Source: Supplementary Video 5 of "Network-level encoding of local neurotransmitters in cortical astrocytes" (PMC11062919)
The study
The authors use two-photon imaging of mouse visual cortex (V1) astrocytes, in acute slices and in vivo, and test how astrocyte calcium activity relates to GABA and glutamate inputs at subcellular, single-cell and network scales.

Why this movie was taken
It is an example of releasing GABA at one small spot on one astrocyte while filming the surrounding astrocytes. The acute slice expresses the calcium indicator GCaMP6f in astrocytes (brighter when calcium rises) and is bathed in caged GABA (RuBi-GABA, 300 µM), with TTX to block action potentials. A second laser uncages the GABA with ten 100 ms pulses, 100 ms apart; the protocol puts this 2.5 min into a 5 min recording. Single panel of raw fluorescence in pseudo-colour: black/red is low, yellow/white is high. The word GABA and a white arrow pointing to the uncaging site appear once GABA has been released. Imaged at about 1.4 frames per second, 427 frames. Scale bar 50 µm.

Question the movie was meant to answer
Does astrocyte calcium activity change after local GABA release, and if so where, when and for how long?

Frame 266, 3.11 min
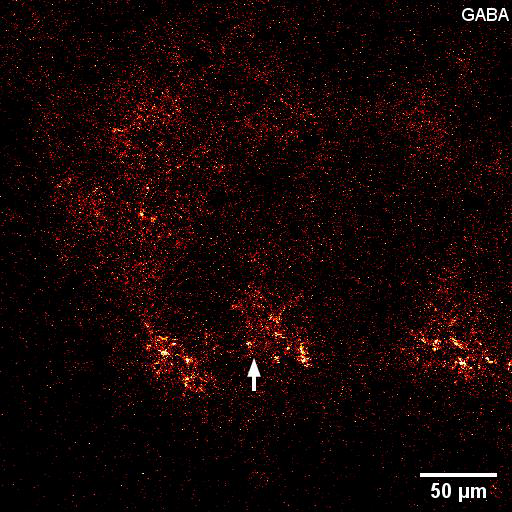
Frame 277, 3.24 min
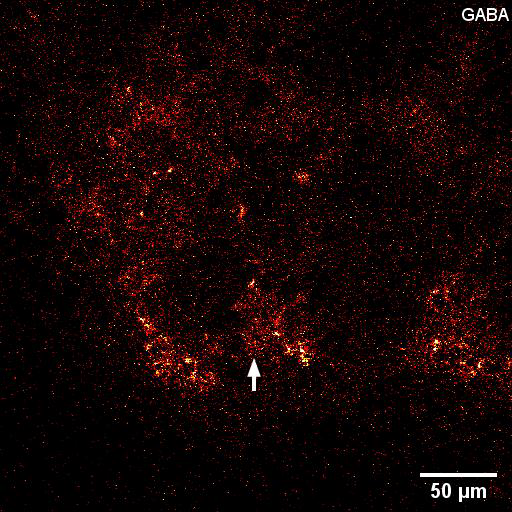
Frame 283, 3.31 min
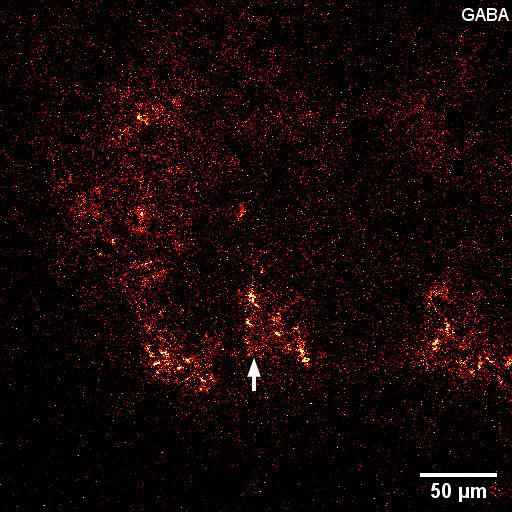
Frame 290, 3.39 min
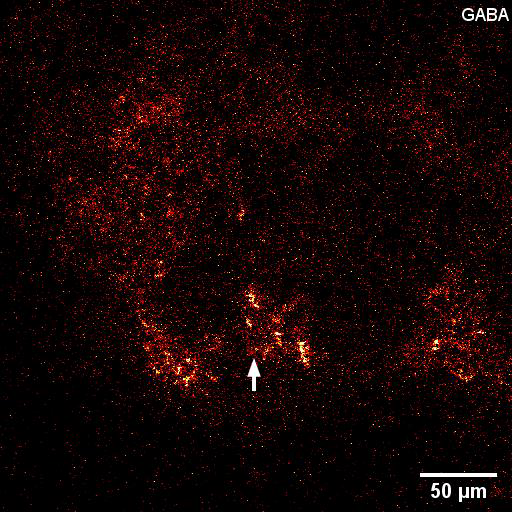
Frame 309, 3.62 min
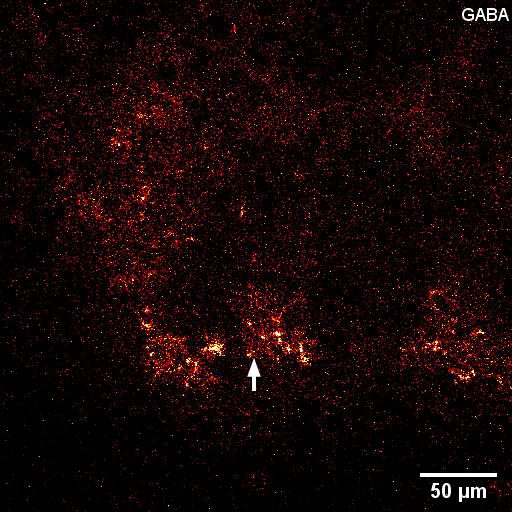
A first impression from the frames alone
A 2 s GABA pulse is followed by a raised activity state lasting more than two minutes. Frames: from about 2.85 min to the last frame the cell nearly always has several lit domains. The lower-right edge is visible in almost every sheet frame from 2.99 to 4.62, whereas baseline events in this cell were fewer and usually shorter. Inference: the cell may enter a persistent state (sustained IP3, repeated store refilling, or store-operated entry) that outlasts the transmitter and acts as a short-term memory of the input. The state has not ended when the recording stops.

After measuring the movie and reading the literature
Brief GABA release, minutes of raised astrocyte calcium
In the one astrocyte targeted here, calcium signal steps up about 20 seconds after a brief local GABA release and is still raised when filming stops; the paper already reports this across many cells, and in this cell it is different patches lighting in turn, not the whole cell switching on.

What could not be tested comes first. The movies include no laser-only or receptor-blocked recording, nobody imaged GABA clearance, and filming ends 150 s after release. The one other GABA-uncaging movie fails the whole-cell test: in Video 3 the cell is back near baseline after about a minute, and only the near-site patch stays up, decaying.

In this movie, 1 of 1 targeted cell does stay more active until the end. Its signal is 18.7% higher from frame 241 on, and 94% of frames lie above baseline mean + 2 SD, against 5% before. Searched the same way on both sides, the best step is 18.3% after release and 8.3% in baseline. It survives a mask of the whole territory and removal of the brightest patch. Drift, fading and the laser flash do not explain it.

The form is not a cell-wide state. Nothing rises for about 20 s. Then patches light in turn: core, lower-right edge, upper-left, middle, and last the tissue beside the arrow, 1.65 min after release. Under a quarter of mask pixels rise clearly, and 2 of 9 target tiles rise over 20%, no more often than tiles elsewhere. Only the lower-right edge is lit nearly throughout, and it is fading. Event number barely changes.

Neighbours weaken the link to GABA. The left cell was brightening before the laser, and a right-cell patch began a spell of over three minutes before it. Attribution leans on the paper's population: 19 of 27 cells respond, later event bins are significant, and laser-only and GABA-B-blocked groups show no mean change, although the blocked group has a small rise in one bin.

The paper already reports the finding: increases often lasted the full 2.5 min, plotted by cell in Fig. 2h. It shows no wavefront from the site and, for glutamate and neighbours only, raised activity 9.5 min later. Its Discussion proposes integration over minutes. The nearest outside paper opened is Mariotti 2018, with long-lasting GABA-B astrocyte oscillations after interneuron firing.

Release from internal stores through GABA-B receptors is the likeliest mechanism, but it is inferred here. Store-operated entry, a held state and memory are untested. Left as new is one cell's patch order, which spontaneous long spells could also give. A published, ordinary result.

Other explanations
1. Spontaneous slow change or rising slice excitability (about 25%). For: left neighbour ramps and right neighbour holds a 196 s lit patch, both beginning before the laser; 20 s lag; 3 of 42 non-target tiles begin long spells before the laser. Against: target baseline nearly flat (1.0%/min); upper cells do not rise (-3.6, -2.6, +0.1% at the end); population laser-only control negative.
2. GABA lingering at the site (about 10%, may add to the main account). For: only glutamate release was imaged with a sensor (0.5-1 s). Against: tissue beside the arrow lights last and active patches move.
3. Laser heating, light damage or imaging drift (below 5%). Against: drift at most 0.15 px, falling dark tissue, laser-only control. Noted against this dismissal: raw p in laser-only bins is 0.011 at 0-30 s, 0.049 at 30-60 s and 0.038 at 90-120 s, 0.12-0.19 after correction.
4. Store-operated entry as main sustaining mechanism (untested; below 15%). Prefrontal baclofen transients survive calcium-free solution (49.9%, not different from rundown) and vanish when stores are emptied, but that does not address minutes-long activity.
5. Held, bistable memory state (below 5%). For: level not back at the end. Against: patches change, leading patch declines, Video 3 whole cell returns to near baseline in about 1 min.

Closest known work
PMC11062919 (opened; source): same result, with statistics and controls. Left over: only this cell's patch order and the long-lit lower-right patch.
PMC5758790, Mariotti 2018 (opened by keyword passages): nearest outside paper opened. Somatostatin-interneuron firing evokes 'robust long-lasting' GABA-B-dependent calcium oscillations in cortical astrocytes. Same: brief GABAergic input, prolonged activity. Differs: neuronal release with peptide, not one uncaged spot.
Mariotti et al. 2016, Glia, 'The inhibitory neurotransmitter GABA evokes long-lasting Ca2+ oscillations in cortical astrocytes' (title in reference lists; not opened, so a lead only).
PMC9102536 (passages): visual cortex, interneuron-evoked GABA-B/IP3R2 astrocyte calcium with sustained microdomain responses.
PMC12257579 (passages): GABA-B calcium in prefrontal astrocytes needs stores and is reduced by PLC/IP3 blockers; bath application.
PMC3893197 (abstract opening only): spontaneous long-lasting calcium events in striatal astrocytes under TTX, relevant to the spontaneous rival.

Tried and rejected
Event counting (z>5 connected components): almost no rate change in the target; the detector merges touching events but finds only 1 event before and 1 after in dark tissue. Lit-frame fraction: rejected as a measure, baseline already 0.81-1.00 in these cells. Left-neighbour rise as a network effect of GABA: rejected, ramping before the laser. Earlier claim of '4 of 4 movies': withdrawn, because Video 3's whole cell returns near baseline and Video 1 has agonist present. Step size at frame 243 alone as evidence: replaced by the same best-step search before and after, since that frame was chosen after looking. Fig. 3b as this field: does not look like it.

